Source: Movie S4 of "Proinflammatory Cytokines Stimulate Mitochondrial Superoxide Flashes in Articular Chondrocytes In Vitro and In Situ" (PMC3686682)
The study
The authors isolate cartilage cells (chondrocytes) from the hip and knee joints of 4-week-old transgenic mice carrying a superoxide sensor in their mitochondria, image them live in culture and in intact cartilage, and test what inflammatory cytokines do to mitochondrial superoxide production.

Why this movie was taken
It is the example of cultured, first-passage chondrocytes treated with the cytokine IL-1β (10 ng/ml in the methods); no untreated cell is shown for comparison. Green is mt-cpYFP, a sensor in the mitochondria that the authors use as a superoxide indicator (brighter when superoxide rises); the channel shown is presumably the 488 nm excitation one, but the caption does not say so. Single panel, confocal time-lapse, 100 frames at 1 frame per second (about 100 s), field 61 × 61 µm (about 0.12 µm per pixel). No clock or scale bar is visible in the frames supplied; the time since IL-1β was added is not stated.

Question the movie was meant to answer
In a chondrocyte treated with IL-1β, does the mitochondrial sensor signal change over time, and if so where, how often and for how long?

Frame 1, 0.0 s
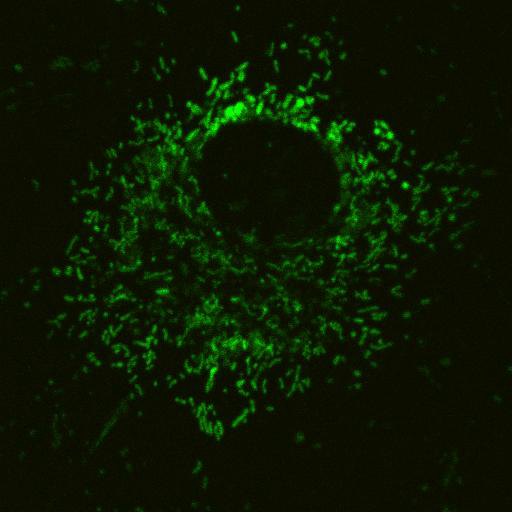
This is a single cultured chondrocyte whose mitochondria carry mt-cpYFP in their matrix. In cartilage, which has no blood vessels and little oxygen, these cells make ATP largely by glycolysis, yet their mitochondria still respire, and electrons leaking from the respiratory chain turn oxygen into superoxide. IL-1β, acting through its receptor and NF-κB and MAP kinase signalling, is known to push chondrocytes toward breaking down matrix and to raise oxidant production. The movie asks whether that stress appears as sudden events in individual mitochondria. In other cells, mt-cpYFP "flashes" last roughly ten seconds and accompany brief loss of membrane potential; because cpYFP also responds to pH, matrix alkalinization could contribute to any rise.

The cell is spread flat, with hundreds of mitochondria filling the cytoplasm around a nucleus that excludes the sensor. Most are separate short rods and dots rather than a joined network, so one could change without its neighbours. Whether IL-1β caused this fragmentation cannot be judged without an untreated cell. Signal is strongest in clumps along one side of the nucleus, probably because mitochondria crowd and overlap there in thicker cytoplasm. A single frame cannot tell that steady brightness from a flash in progress, so this is the baseline for comparison.

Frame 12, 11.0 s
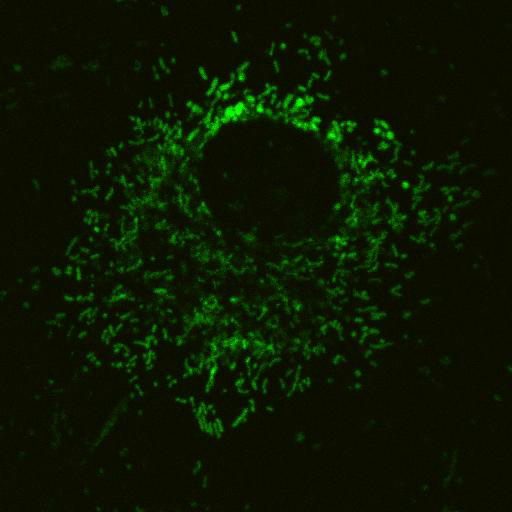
The first probable superoxide flashes appear within these 11 s, each in one mitochondrion. The clearer one is a faint, small mitochondrion in the cytoplasm on the far side of the nucleus from the bright clumps: its mt-cpYFP signal about doubles between 3 and 6 s and is falling again by 11 s, while it stays in place. A rod near the clumps also brightens at 3 to 5 s, by about a third, and is only slowly declining, so slight refocusing is possible there. Both changes are local, which fits a trigger inside each organelle. Across the cell the signal drops by about 10%, more likely bleaching than falling superoxide. IL-1β is therefore not driving a continuous, cell-wide rise on this timescale, though it could have raised the steady level before recording began or could make such local events more frequent.

The bright clumps beside the nucleus nearly hold their intensity throughout. A flash of about ten seconds, as known from other cells, should have risen or faded visibly by now, so this supports crowded or sensor-rich mitochondria rather than a flash caught in progress. Most mitochondria stay in place, with only small shifts and wiggles, probably because the cytoskeleton and dense cytoplasm hold them, so a brightening can usually be assigned to one organelle.

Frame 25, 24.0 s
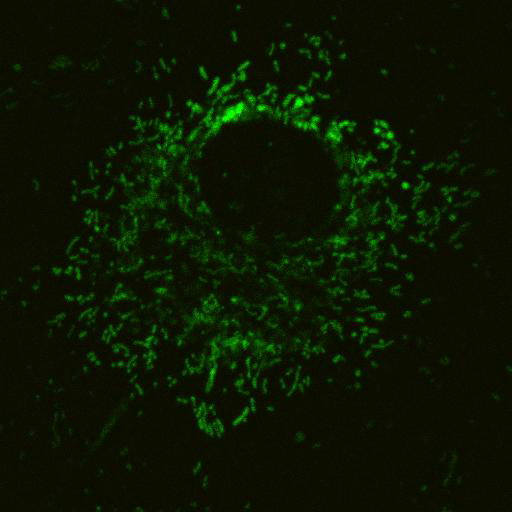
A short, rod-like mitochondrion, close to the nucleus at the end of the crowded perinuclear band, enters a clear superoxide flash. Two adjoining bright segments light up together from about 16 s; mt-cpYFP rises to about 1.8 times its earlier level by 19 to 20 s and is only beginning to fall at 24 s. The two segments brighten as one, which suggests that they share a matrix or are electrically coupled, while the mitochondria touching them stay unchanged. A rise this fast, in an organelle that hardly moves, is what a brief depolarization with a burst of respiration would give, with superoxide, matrix alkalinization or both raising the signal; in HeLa cells a pH probe insensitive to superoxide reports comparable flashes (PMC3981180). The faint mitochondrion that brightened in the first seconds is back to its starting level by about 14 s. Most mitochondria remain quiet, and the continuing slow dimming, similar across the cell, fits bleaching.

In the brightest clump against the nucleus, neighbouring mitochondria lose their distinct outlines from about 18 s and look like one smoother mass. They are probably sliding over one another or shifting slightly in depth. Fusion is possible, but overlap at this resolution looks the same, and only mixing of matrix contents would show it. The clump does not clearly gain signal, so this is rearrangement rather than a superoxide burst.

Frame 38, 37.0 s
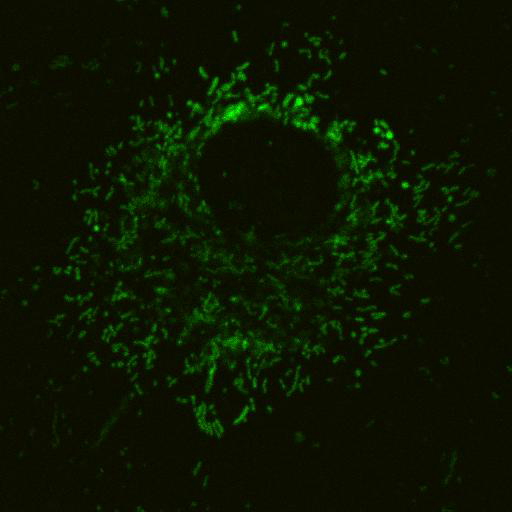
Two more mitochondria have probably started superoxide flashes, both near the cell's margin. On the flank away from the bright perinuclear clumps, a small mitochondrion that was already a bright, slightly elongated spot gains half again in mt-cpYFP signal within about 2 s of 32 s, and rounds up as it does so. Beyond the clumps, one end of a thin mitochondrion roughly doubles between 31 and 34 s and is still bright at 37 s. Rods beside each, within a micrometre or two, do not brighten, so the triggers seem to lie inside single organelles rather than in a signal spreading through the cytoplasm. The rounding may be brief swelling of the matrix as ions and water enter, although a brighter spot also looks rounder at this resolution. The rod beside the nucleus that was flashing at 24 s fades in place to its starting level by about 31 s, so its event lasted about 10 s at half height.

In other cells such flashes probably begin with a brief depolarization and a burst of respiration, and matrix alkalinization could raise cpYFP in the same way. A few smaller brightenings, including a dot at the far margin from about 27 s, could be weak flashes or organelles tilting into focus. The rest of the cell stays quiet and keeps dimming, so IL-1β is producing no synchronized response here.

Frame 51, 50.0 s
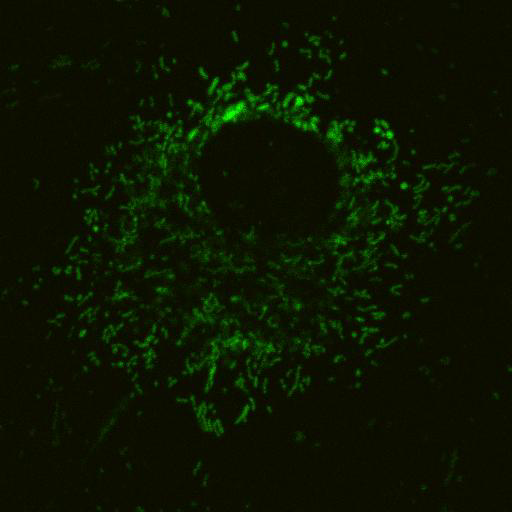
The small mitochondrion on the cell's flank is ending its probable superoxide flash. Its mt-cpYFP signal sagged near 38 s, rose again to a peak near 42 s, and is close to its starting level by 50 s, about 15 s at half height; two humps suggest that it depolarized or respired in two bursts. It stays in place and becomes slightly elongated again as it dims, which favours a transient in its matrix over an organelle drifting through focus. The signal probably falls as the burst of respiration ends and superoxide is cleared by matrix superoxide dismutase (SOD2), although matrix pH returning to normal would look the same.

Other mitochondria flash in the same seconds. A rod at the far end of the cell jumps at 38 to 40 s to nearly twice its level and is back to baseline by about 50 s. A dot about 12 µm from the first mitochondrion, near the same edge, jumps at 44 s, nearly doubles by 47 s and is already declining. A short rod beside the nucleus brightens abruptly by about half at 49 to 50 s. The bright end of the thin mitochondrion beyond the clumps fades by about 47 s. These sites lie many micrometres apart with quiet mitochondria between them, so the triggers look independent, and the events cluster only loosely in time. Most mitochondria stay quiet.

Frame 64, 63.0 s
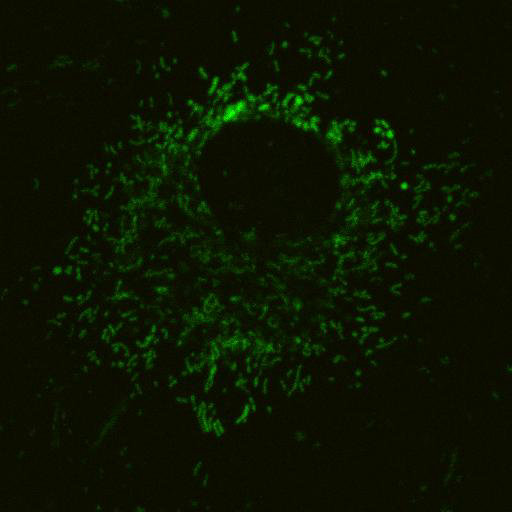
Another mitochondrion at the cell's edge, near the site of the first edge event, is in a long superoxide flash. Its mt-cpYFP signal climbs from about 51 s, passes half its rise by 53 s, and stays near 1.8 times its earlier level through 63 s, so superoxide production or matrix pH is being held up rather than pulsed. A small mitochondrion between the nucleus and the far end of the cell fires a shorter event, rising from 55 s to a peak near 59 s and falling by half before 63 s. The round mitochondrion across the nucleus, bright from the start, gains about a quarter at 53 to 57 s and keeps most of that gain, a modest change on a high baseline. It lies about 40 µm from the flashing edge mitochondrion with quiet mitochondria between, which favours local triggers, although IL-1β could still make each organelle more likely to fire.

The dot near the edge that jumped at 44 s returns to its earlier level by about 60 s, a completed flash of roughly 10 s at half height. The rod beside the nucleus has lost about half of its gain, decaying more slowly than the others, and a dot less than 2 µm from it brightens weakly at 54 to 60 s; coupling between neighbours is possible but not shown. The perinuclear clump stays bright without a discrete event, and the first edge mitochondrion has not fired again.

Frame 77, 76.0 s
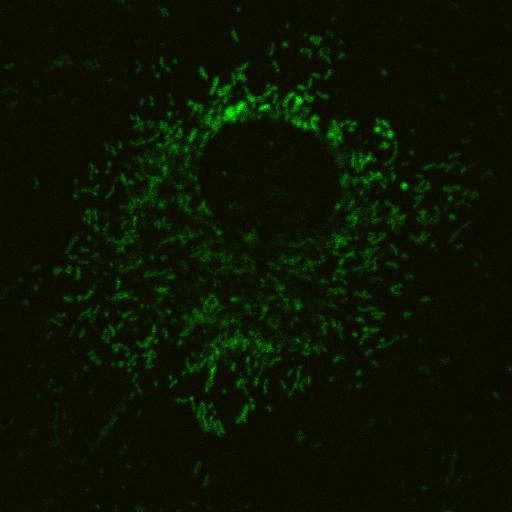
The mitochondrion at the cell's edge is ending its superoxide flash. Its mt-cpYFP signal falls to half its rise by about 67 s and is near its starting level by 72 to 74 s. It fades in place while the organelles beside it stay quiet, so the event, raised since about 52 s, lasted about 15 s at half height and stayed within one mitochondrion, much like the first edge event. The fall probably reflects SOD2 clearing superoxide once the burst ends, or matrix pH recovering.

The small mitochondrion between the nucleus and the far end of the cell, nearly back to baseline at 69 s, brightens again at 70 to 73 s, more weakly than before. If this is a second flash, about ten seconds was enough for it to recover; slight refocusing could also contribute. The round mitochondrion across the nucleus loses its modest gain by about 73 s but remains far brighter than its neighbours, so its steady signal probably comes from abundant sensor or a lasting difference in superoxide or pH, with only a small transient on top. The perinuclear clump only shifts in outline. In this IL-1β-treated cell, events remain brief, local and scattered against a mostly steady population.

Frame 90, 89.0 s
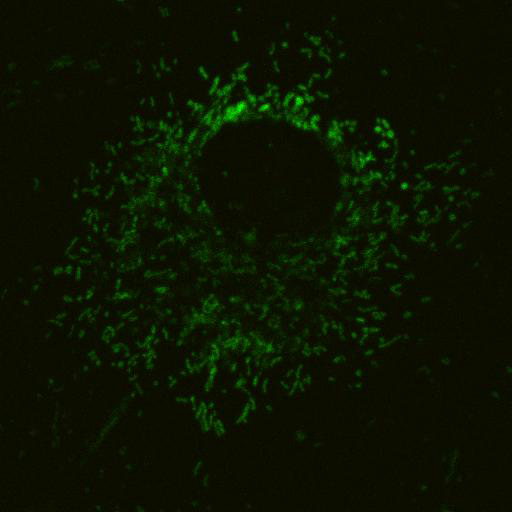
The edge mitochondrion that flashed from 44 s fires again. Its mt-cpYFP signal rises at 76 to 79 s, by about 40% and so less than the first time, and is back near baseline by about 84 s. One mitochondrion can therefore repeat after about half a minute, and the smaller second event may mean that its membrane potential or reducing power had not fully recovered, though bleached sensor or focus could also lower it. The other two edge mitochondria that flashed earlier do not repeat. On the opposite edge, a V-shaped mitochondrion brightens along both arms from 76 s, reaches about 1.5 times its earlier level near 79 s and fades from about 84 s; both arms change together, as expected of one continuous matrix. The rest of the population is quiet and the slow dimming continues, probably from bleaching.

A compact mitochondrion on the flank beside the nucleus keeps gaining signal slowly, over tens of seconds, too gradual for a typical flash; it may be rounding up or moving into focus. The round mitochondrion across the nucleus keeps its high signal, more likely a compact, sensor-rich organelle than a flash, though a lasting difference in matrix superoxide or pH is possible.

In the perinuclear clump, mitochondria shift against one another without a discrete burst. Without an untreated cell, the link between these events and the cytokine stays open.

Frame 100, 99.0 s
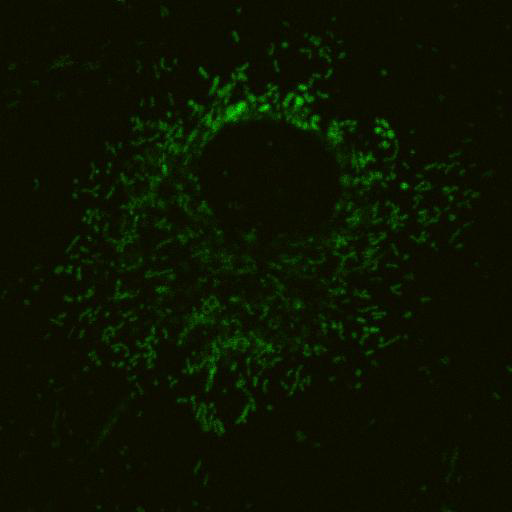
Three mitochondria brighten abruptly in the last five seconds, and the movie stops before any could fade. Two lie about 4 to 5 µm apart toward the flank opposite the earlier edge flashes: a small one from about 94 s, by nearly half, and a short rod from about 95 s, by about half or more. The third, just outside the perinuclear crowd, rises from about 97 s to roughly 1.6 times its level by 99 s. Each starts as sharply as the completed flashes and its neighbours do not follow, so these are probably superoxide flashes at onset, although without a decline refocusing cannot be excluded. The two close together could share a local signal such as calcium, but two events are too few to tell. The edge mitochondria that flashed earlier stay near their neighbours' level.

The compact mitochondrion on the flank beside the nucleus stays bright and lengthens slightly, more likely moving or reorienting than flashing. The round mitochondrion across the nucleus holds its mt-cpYFP signal, which again fits a sensor-rich organelle better than a flash, and the perinuclear clump keeps its relative brightness.

Over about 100 s, then, this IL-1β-treated chondrocyte shows about ten probable flashes, most 8 to 15 s long at half height and confined to one mitochondrion, with no spread or cell-wide rise. Whether IL-1β changed their frequency needs untreated cells, and separating superoxide from matrix pH needs an independent pH measurement.

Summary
Chondrocyte mitochondria carry respiratory electrons, some of which leak to oxygen and form superoxide; SOD2 in the matrix clears it. mt-cpYFP reports a matrix signal attributed to superoxide, although pH also affects it. In this IL-1β-treated cell, hundreds of mostly separate mitochondria surround the nucleus, and nearly all kept a steady relative signal while the whole cell dimmed evenly by about 45%, probably from bleaching. Against this background about ten mitochondria brightened abruptly, by 1.4 to 2 times, and faded in place. The first, a faint one, rose at 3 to 6 s; a rod near the nucleus followed from 16 to 28 s, then mitochondria near the margin from about 31, 32, 38, 44 and 51 s, a rod beside the nucleus from 49 s, one in the cytoplasm from 55 s, and one on the opposite edge from 76 s. The one that fired at 44 s fired again, more weakly, at 76 s. Three more were rising when the movie ended. Adjacent organelles mostly stayed quiet, so the triggers were probably inside each mitochondrion. The round mitochondrion across the nucleus was bright from 0 s and showed only a modest rise near 55 s. The perinuclear clump rearranged without a burst.

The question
Largely answered for this cell. The signal does change over time, locally and briefly: about ten probable flashes in about 100 s, scattered from beside the nucleus to the cell edge, most lasting roughly 8 to 15 s at half height, each in one mitochondrion. The clearest evidence is the frames from 16 to 28 s, 32 to 50 s, 38 to 48 s, 44 to 55 s and 51 to 70 s. No spread or cell-wide rise occurred. The count is approximate: small mitochondria tilting into focus can mimic weak events, and flashes in the crowded perinuclear region may be missed. Without an untreated cell, the movie cannot show that IL-1β caused or altered them. Another chondrocyte recording from the same study, captioned without a cytokine, showed one clear flash in 50 s, but it was chosen as an example, so the two cannot be compared as rates. This channel cannot separate superoxide from pH; in HeLa cells, similar flashes were seen with a pH probe insensitive to superoxide (PMC3981180).

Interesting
Some mitochondria look ring-shaped, including one beside the nucleus at 76 and 99 s. Rings could be the "doughnuts" seen under oxidative stress in other cells, but curved or overlapping rods look similar. I am moderately sure of the shape and unsure of the cause. Z-stacks or super-resolution in treated and untreated cells would test it.

The small edge mitochondrion that flashed from 32 s became rounder while bright and elongated again as it faded. This could be reversible matrix swelling during the flash, but a brighter spot near the resolution limit also looks rounder. Confidence is low; an outer-membrane marker imaged alongside the sensor would test it.

One edge mitochondrion flashed twice, about 32 s apart, the second time more weakly. I am fairly confident of both events. Membrane-potential imaging would show whether recovery limits the repeat.

The persistently bright, round mitochondrion, visible from 0 to 99 s, differs stably from its neighbours. I am confident that it persists. It may be swollen, sensor-rich, or have a different matrix pH or superoxide level. Co-imaging membrane potential, an independent pH sensor and a second matrix protein would separate these.

